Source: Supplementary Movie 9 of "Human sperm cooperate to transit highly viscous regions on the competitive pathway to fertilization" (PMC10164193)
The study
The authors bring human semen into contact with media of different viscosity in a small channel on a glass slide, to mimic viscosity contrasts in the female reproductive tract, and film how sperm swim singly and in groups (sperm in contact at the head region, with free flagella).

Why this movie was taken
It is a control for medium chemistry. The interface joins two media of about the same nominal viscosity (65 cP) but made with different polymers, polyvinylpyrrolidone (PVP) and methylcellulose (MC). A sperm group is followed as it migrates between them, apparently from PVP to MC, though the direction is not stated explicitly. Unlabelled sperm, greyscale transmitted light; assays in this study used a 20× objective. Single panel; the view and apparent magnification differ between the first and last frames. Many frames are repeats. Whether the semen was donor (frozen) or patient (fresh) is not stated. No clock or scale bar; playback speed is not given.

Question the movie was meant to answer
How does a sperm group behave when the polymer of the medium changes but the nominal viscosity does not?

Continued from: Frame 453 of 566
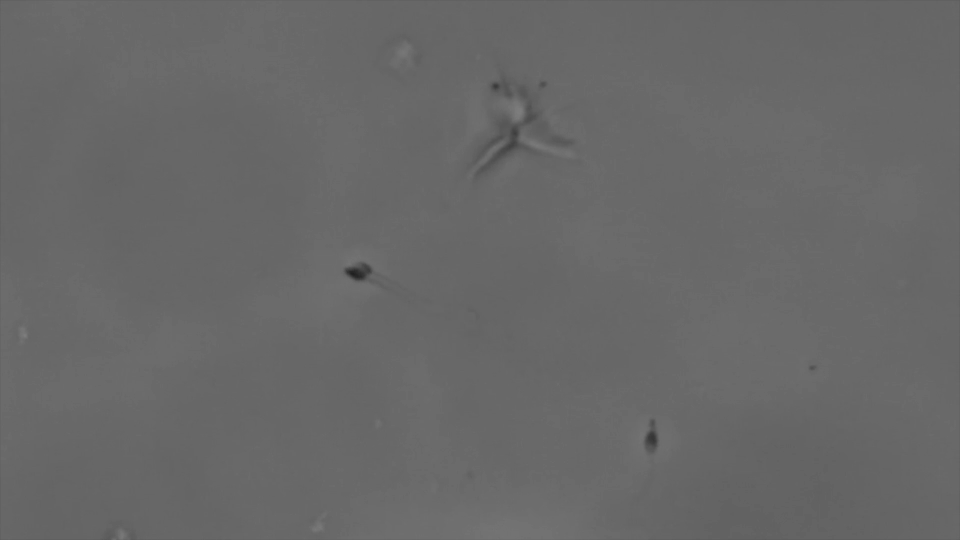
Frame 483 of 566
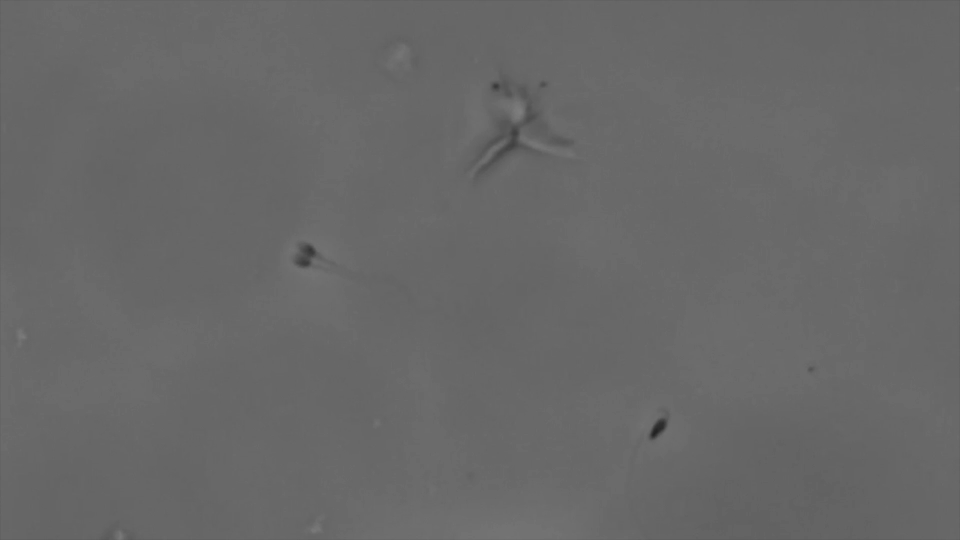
The pair keeps rolling and swimming through the labelled MC as one body, gaining roughly two head lengths past the fixed branched debris in even steps, with no sign of slowing as the run in MC lengthens. The overlapping heads close into one dark oval, and shortly afterwards the two tails merge into a single path. Both then reopen, heads side by side and tails parallel behind the necks. This matches the joint eclipse seen in PVP, so head contact and tail alignment both survive the polymer change. Just after reopening, the darker profile appears to pass from one head to the other before both pale, probably because the flattened heads turn edge-on or change depth at different moments.

The folded-neck sperm's burst fades: it gains about half a head length, mostly early, then mainly pivots as its head darkens and narrows and its leading knob opens into a thin loop. Rolling probably redirects its folded tail's force from propulsion into turning.

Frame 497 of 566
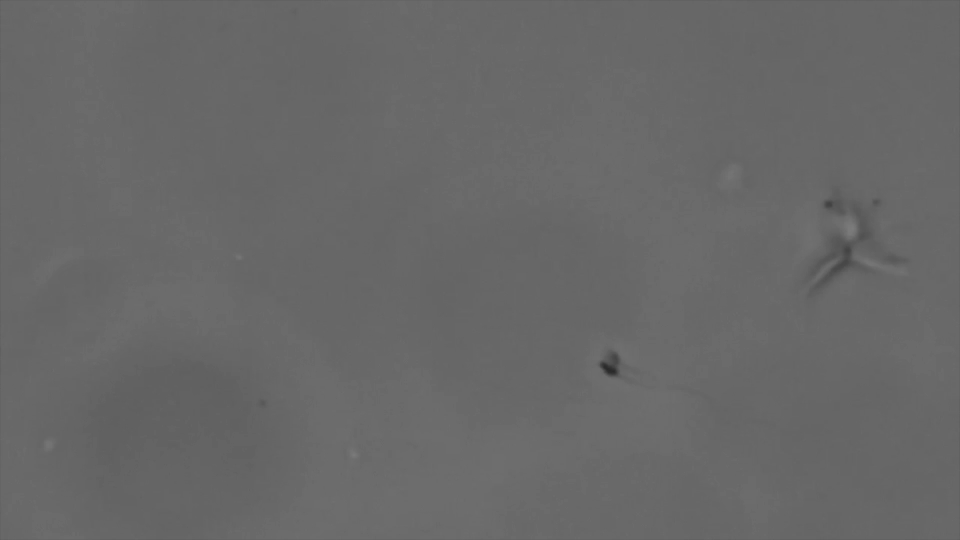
The pair keeps swimming through the labelled MC with its heads joined, although most of its apparent backward shift is the stage being moved to follow it. The fixed branched debris and the specks ahead jump by the same amount. Measured against that debris, the pair gains a little over one head length, close to its earlier pace. Its drive therefore still shows no sign of fading.

The heads go from two similarly dark ovals side by side to one dark, narrow leading head with a paler partner staggered beside it, which fits continued rolling that tilts the flattened heads or shifts their depths differently. Two tails again leave separate necks and run nearly parallel, so their alignment persists, though the stage jumps hide any beat phase.

The folded-neck sperm makes no measurable headway before leaving the view, so its burst of thrust has not resumed. The broad round shadow ahead travels with the chamber and is probably an out-of-focus object, not an interface.

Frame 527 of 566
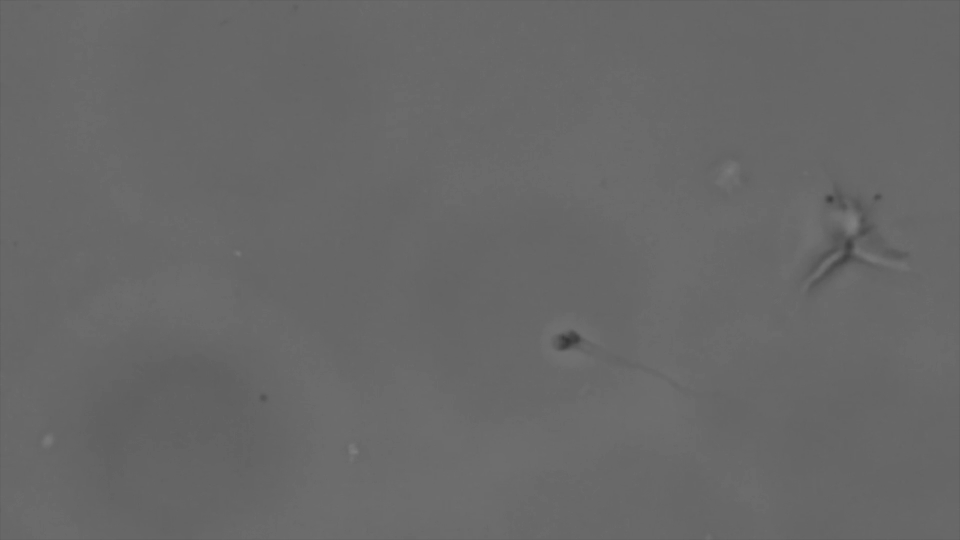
The pair makes another roll through the labelled MC as one body and keeps up its drive, gaining about two head lengths past the branched debris in small, fairly even steps. That is close to its earlier pace, if slightly below it. The debris, once a possible obstacle ahead, now lies behind it.

The heads begin side by side, one darker than the other, and close into one dark oval with a lighter centre. They then reopen as paler, staggered ovals, one leading. The lone oval is probably the two flattened heads stacked along the line of sight, with its light centre a focus effect. The two tails leave the necks separately at first, then share one path through the eclipse and stay nearly merged as the heads reopen. Staying this close while bending still favours coupled beats, although a hidden or defocused tail could look the same.

With the folded-neck sperm gone from view, the pair still swims steadily, so its progress does not depend on that neighbour.

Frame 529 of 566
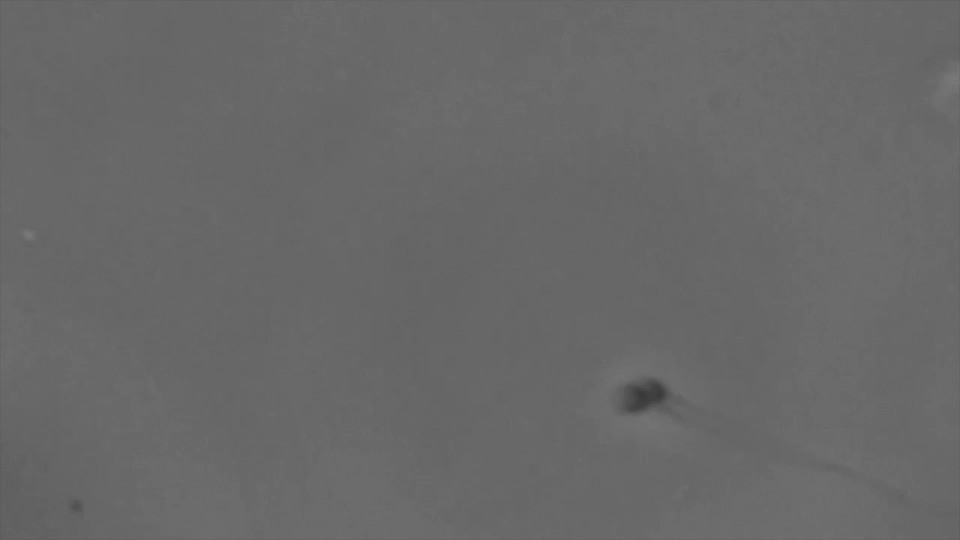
The pair remains joined at the heads in the labelled MC, with no resolvable change in its swimming. The view has been enlarged nearly twofold, so the larger cells and new positions are not growth or travel. Scaled against the suspended specks ahead, the heads gain at most a small fraction of a head length, too little to judge speed.

The enlargement shows the pair's arrangement better. Two dark bodies overlap in a stagger, and the leading one has a softer front, probably because that head is tilted or lies at a slightly different depth. Two faint tails leave separate necks, run side by side for one to two head lengths, then converge into one gently curved path. My last note, which called the tails nearly merged as the heads reopened, therefore understated their separation near the necks. Two free flagella held close farther back fit fluid coupling in MC as in PVP, but this brief interval cannot show whether they beat in phase.

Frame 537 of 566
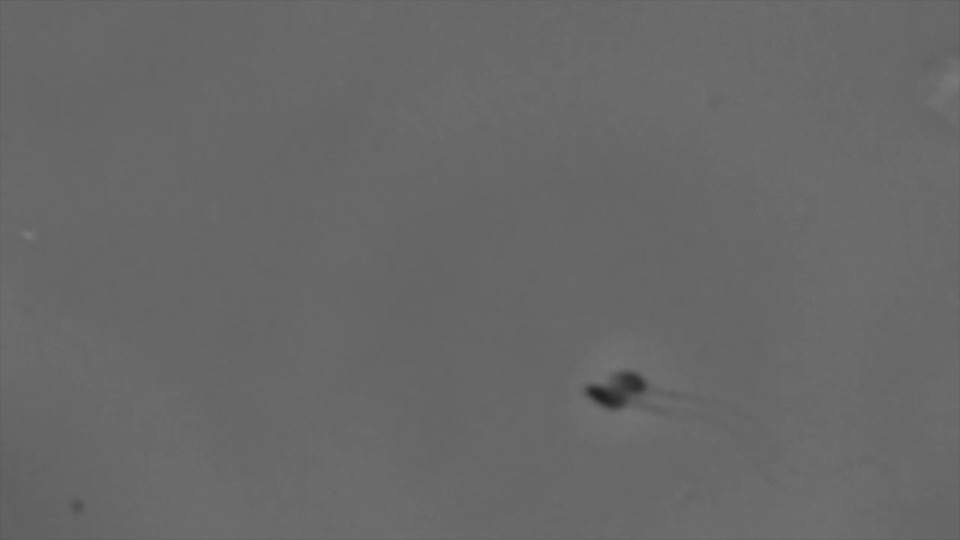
The pair keeps its drive in the labelled MC, gaining roughly two-thirds of a head length past specks that stay put, which matches its earlier pace. As it rolls, the overlapping heads open into two ovals in clear stagger. The rear head turns dark and narrow first; it then broadens while the leading head becomes the dark, narrow one. This repeats the hand-off seen earlier in MC. If the flattened heads are joined at an angle, one rolling body would bring each edge-on in turn, although independent tilting or depth changes could do the same.

The tails go from one gentle bow to a steep distal wave, then sweep sideways as their far ends fade, probably out of focus. Near the necks they now resolve as two lines with matching curvature over several head lengths, without splaying or crossing. This supports similar phase, at least proximally, so the coordination seen in PVP apparently persists in MC.

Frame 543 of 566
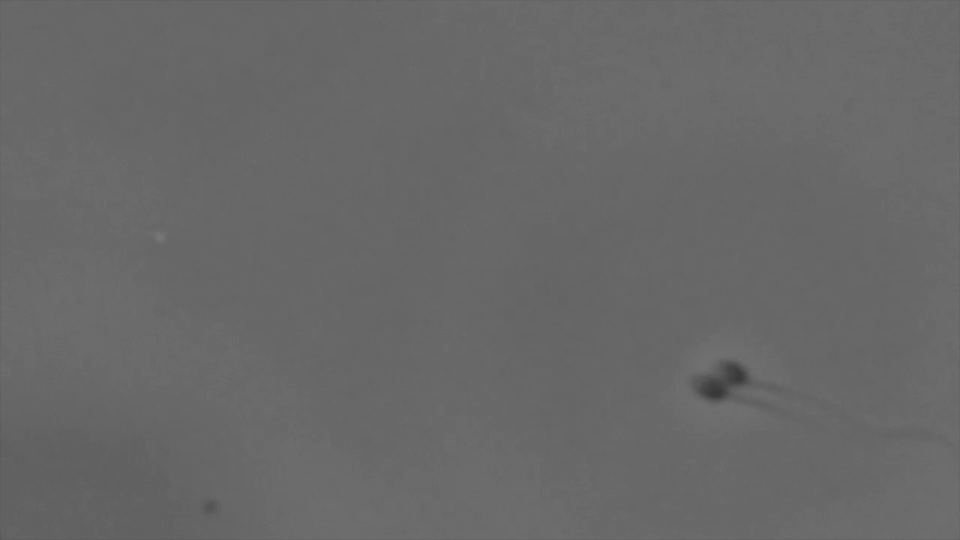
The pair keeps driving through the labelled MC at its earlier pace. It appears to slip back toward its tails because the stage was moved: the suspended specks make the same smeared jump and then partly return. Measured against those specks, the heads gain a little over half a head length. They also swing sideways by about a quarter of one, small enough to be beat-driven yaw rather than a turn.

The leading head goes from dark and narrow to broader and paler, while its partner stays an oval touching it from behind. This is probably the edge-on head rolling back toward its flat face, the next step in the hand-off seen earlier.

The tails run as two lines for about three head lengths, then converge into one path whose distal bend goes from steeply curved to flattened out. One shared distal path through this shape change favours similar phase farther along the tails, beyond the proximal match seen before, although overlap in projection could hide a lag.

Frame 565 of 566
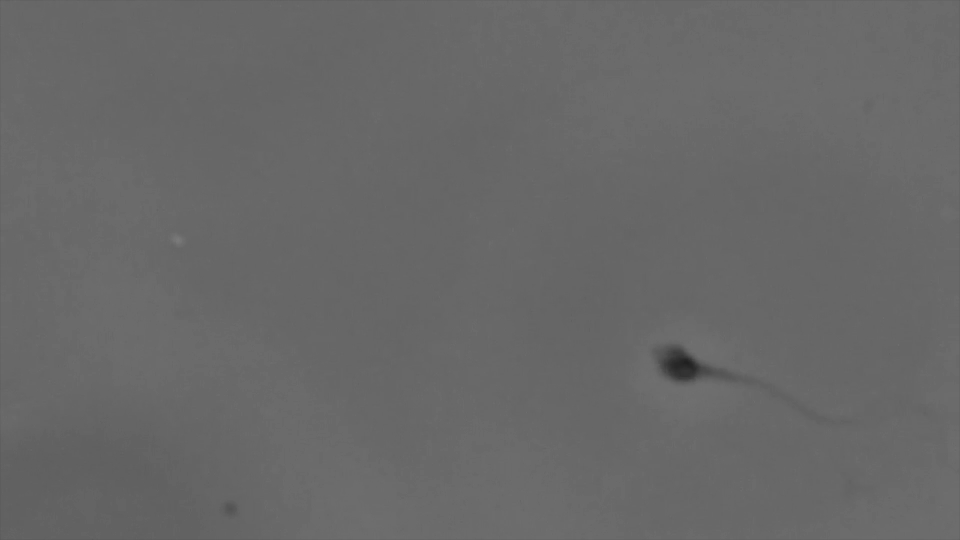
The pair completes another eclipse in the labelled MC without parting, and it is still driving forward at the end: it gains about one and a half head lengths past the suspended specks in fairly even steps, despite a stage shift midway. The two pale, staggered heads slowly overlap while their tails stay apart and parallel. They then close quickly into one dark oval, briefly with a lighter centre, and the tails collapse into a single path a few frames later. By the end a paler head edge begins to emerge ahead of the dark one, and the merged tails carry a clear bend. Rolling as one body explains this best, though refocusing during the stage move may add to the darkening.

Across the movie, head contact and close tail alignment survive the labelled change of polymer, and speed falls by only around a tenth. Rolling slows more: recent eclipses come about 50 frames apart, against about 33 early in PVP. So matched nominal viscosity roughly preserves thrust and keeps this pair together, but its gait is not identical throughout. One pair, an unseen boundary and possible mixing limit the conclusion.

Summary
A pair of human sperm, joined at the heads, swims through viscous polymer as one body. Drag dominates inertia here, so dynein-driven bending in two free flagella must supply thrust continuously. In PVP, the pair moves about 17 head lengths past the same debris cluster between frames 1 and 201, roughly one per 12 frames. Its heads repeatedly eclipse and reopen, probably because the flattened heads roll together. Its tails stay close with similar curvature, favouring similar phase, perhaps through fluid coupling.

The "Entering MC" caption appears at about frame 255, while one image is held (frames 250–325). Swimming then resumes from the same position. In MC the pair keeps its contact, loses only around a tenth of its speed, and rolls more slowly than early in PVP. Apparent backward jumps, as at frames 25, 235 and 497, are stage moves.

The pair's path turns gradually by about 40° over the movie. A companion sperm, probably folded at the neck, wobbles and advances only intermittently.

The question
The movie answers partly. When the labelled polymer changes at similar nominal viscosity, this pair does not stall, reverse or separate, and it is still joined and advancing at frame 565. Progress is about one head length per 12 frames in PVP (frames 1–201) and one per 12 to 13 in MC (frames 326–484), slightly slower near the end.

The gait is not identical, though. Head eclipses come about 33 frames apart up to frame 173, and mostly 47–60 apart in MC. One slow half-turn of about 70 frames precedes the caption, so the slowing cannot be pinned on the boundary. No interface is visible, mixing is possible, and absolute speed cannot be measured. One pair cannot establish a rule for groups. In the companion movie of a 65 cP PVP to 50 cP MC crossing, the group does come apart, whereas the study describes a 65 to 15 cP crossing without disbanding. Matched viscosity alone therefore may not explain who stays together.

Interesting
1. The pair's rolling slows by about half again, while speed barely changes (eclipses near frames 40, 74, 102, 140, 173, then 245, 354, 414, 464, 514, 560; the hold removes about 77 frames between the 245 and 354 events). In bovine sperm, rolling is suppressed more by viscoelasticity than by viscosity (PMC8387022), so MC elasticity is one candidate; a nearby surface or drift in the beat are others. I am fairly confident of the slowing, unsure of the cause. Filming pairs that stay in PVP for as long would test it.

2. The joined heads and tails eclipse almost together, the tails a few frames later (frames 137–145, 457–470, 557–565). The pair may roll as a slightly twisted unit that holds its flagella close. I am fairly confident of the rolling, less so of phase matching, because the frames are too sparse to follow the beat. High-speed 3D imaging would test both.

3. The path turns the same way in both polymers. The debris keeps its orientation in each field, so camera rotation does not explain it. Slower rolling would average out an asymmetric beat less well and could bend the path; unequal thrust, a wall or flow could too. I am fairly confident of the turn and unsure of its cause. Tracking many pairs and singles in uniform PVP and MC would help.

4. The folded-neck sperm gains about 1.5 head lengths in a late burst (frames 421–453), then mainly pivots. Its loop leads, its tail runs back past the head, and the paler end of its head trails (frames 67–129). I am fairly confident of the burst and the fold, less of how rolling redirects thrust; high-magnification imaging of such cells would test this.

